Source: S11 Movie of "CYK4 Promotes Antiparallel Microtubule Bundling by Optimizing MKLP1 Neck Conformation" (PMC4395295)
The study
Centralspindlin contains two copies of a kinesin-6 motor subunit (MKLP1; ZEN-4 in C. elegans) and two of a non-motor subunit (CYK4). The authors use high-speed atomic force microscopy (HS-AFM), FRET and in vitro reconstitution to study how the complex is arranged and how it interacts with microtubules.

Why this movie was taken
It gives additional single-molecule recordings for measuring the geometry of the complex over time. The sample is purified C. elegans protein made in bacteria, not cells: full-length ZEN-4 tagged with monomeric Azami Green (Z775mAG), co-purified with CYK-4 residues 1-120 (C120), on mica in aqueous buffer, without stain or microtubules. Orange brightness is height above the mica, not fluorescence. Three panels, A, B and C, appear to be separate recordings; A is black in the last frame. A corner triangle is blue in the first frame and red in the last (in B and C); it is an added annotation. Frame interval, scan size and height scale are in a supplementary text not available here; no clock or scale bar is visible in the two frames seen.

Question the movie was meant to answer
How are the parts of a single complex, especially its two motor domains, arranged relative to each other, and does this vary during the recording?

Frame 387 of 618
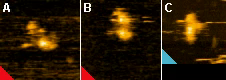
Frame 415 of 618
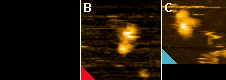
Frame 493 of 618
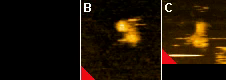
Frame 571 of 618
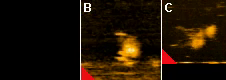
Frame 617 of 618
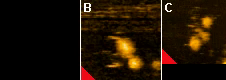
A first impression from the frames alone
Loss of the side lobe in C also frees the complex to rotate, so the lobe may have been a surface anchor. Seen: the three-lobed core keeps nearly one orientation through the sampled frames from about 282 to 423. After 439-443 the line between the two main lobes is near vertical at 476 and 511, oblique at 571-581, closer to horizontal at 599 and steep again at 617. Inference: wider motor parting may come partly from losing a mica contact made by the C120-neck region, rather than only from losing a constraint on the neck. The notes do not separate these explanations.

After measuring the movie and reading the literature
Losing the side lobe does not free rotation
When this protein complex drops its side lobe the two main lobes move apart, but it turns no more than it did earlier in the same recording, and its upper lobe keeps its place on the mica through the event, so this recording does not support the lost lobe being what held it down.

The test that would settle this, varying the surface and following molecules through release, cannot be run on these files. My own account, a head that stays stuck to mica, held in one of two recordings where it could be checked.

Centralspindlin on mica shows two motor heads, a neck mass and, when bound, a CYK-4 fragment (C120). In panel C the complex loses C120 at frame 439. The first reader saw a steady orientation before and a varying one after, and proposed that the lost lobe had anchored the complex.

The frames were described correctly: the axis lies at 67-102 degrees at the sampled frames from 282 to 423 and reaches 152 degrees at 599. Lobe spacing widens from 12.6 nm in the last third of the bound period to about 19 nm, although earlier bound frames measured 15-16 nm. The authors report 12 to 16 nm.

The contrast in orientation does not survive the full record. In the first two thirds of the bound period the axis swings by 28 and 25 degrees SD, against 25 after release; turning over five seconds is 36 degrees before and 34 after. Of bound windows of equal length, 44% are at least as variable as the released record. A clean rise in turning tied to release appears in none of four dissociation recordings. S10 does rise, but starts about two seconds earlier with C120 visible. Against my reading, the single full-length complex in S4 turns less than free ZEN-4.

A faint surface mark tests the anchor. In C the upper lobe shifts by about 1 nm through release, whichever starting point is used for the mark, while the lower lobe becomes more mobile. In S10 both heads shift by several nanometres at release, and one had already moved over 10 nm with C120 bound. Neither recording looks like loss of a fixed C120 anchor. That the steady lobe in C is a motor head, and why it sticks, is inferred.

The paper reports the widening, names mica as a possible artefact, and shows by FRET in solution that CYK-4 changes the neck. It suggests the motor domains adsorb to mica. The scan window jumped shortly before release, so scanning may have helped trigger it; tips can break strong bonds, but that is untested here. This is an ordinary result: the head-link explanation stands, and the rotation claim comes from the choice of frames.

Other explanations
1. C120-neck lobe was the main mica anchor (reader's idea), about 7%.
For: S10 turns more after release; the one full-length C120 complex without dissociation (S4) turns little (5 s rms 27 deg) against C120-free full-length S2 (274 deg); n = 1 each, and label swaps may inflate S2.
Against: no rise in A, B or C. In S10 head 1 moves from (28.1, 6.0) to (17.4, 14.1) nm relative to the surface blob while C120 is still bound, and the axis starts turning at about 8.2 s into the clip, before release at frame 73 (10.1 s). Z601 with C120 (S5) turns freely, 109 deg. In C the upper lobe does not move at release.

2. Frame choice alone explains 'freed to rotate' in C: about 90%, compatible with the best explanation.

3. Scan or tip disturbance triggers the release: about 20% as a contributing cause. The mark jumps about 8 px in y at 425-427 and about 10 px in x at 433-435, just before 439, and 439-441 are streaked. HS-AFM tips can break even biotin-streptavidin. Untested here.

4. Drift: accounts for much of the translation in C (mark and molecule move together, 361-437) but cannot change an axis angle.

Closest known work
Nearest: PMC4395295 (source, opened): same molecules; widening, looser heads, mica caveat and FRET test. Left over: only that rotation shows no rise at release and that the upper lobe held its place in one molecule; neither is a new mechanism.
PMC7876049 (opened): repeats that CYK4 makes the motor domains less flexible; bead motility on microtubules, not AFM.
PMC7496922 (opened): HS-AFM tips can disrupt strong binding; different system.
PMC5627353 (search result only): HS-AFM of a protein with one domain deliberately fixed and the other moving.
Five searches showed no paper on centralspindlin rotation on mica.

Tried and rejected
- Panels A and B as precise replicates: head tracks swap with tail globules in several frames, so they only show that turning is already large before release (5 s rms 173 and 145 deg before, 152 and 154 after).
- Travel across the panel as diffusion: rejected; the faint mark moves too in C and, by eye, in A.
- S10 as a clean confirmation of freed rotation: rejected, turning starts before release.
- S10 as a repeat of the pinned head: failed, both heads move.
- Very small post-release scatter of the upper lobe (0.5/0.7 nm): not kept, because hand-seeded; the varied-start run gives 1.0/1.5 nm.
- Handover of the pin to the lower lobe after 531: lower lobe is steadier, but the mark is out of view, so untested.
- Early frames against the mark: mark is clipped or streaked, so not relied on.

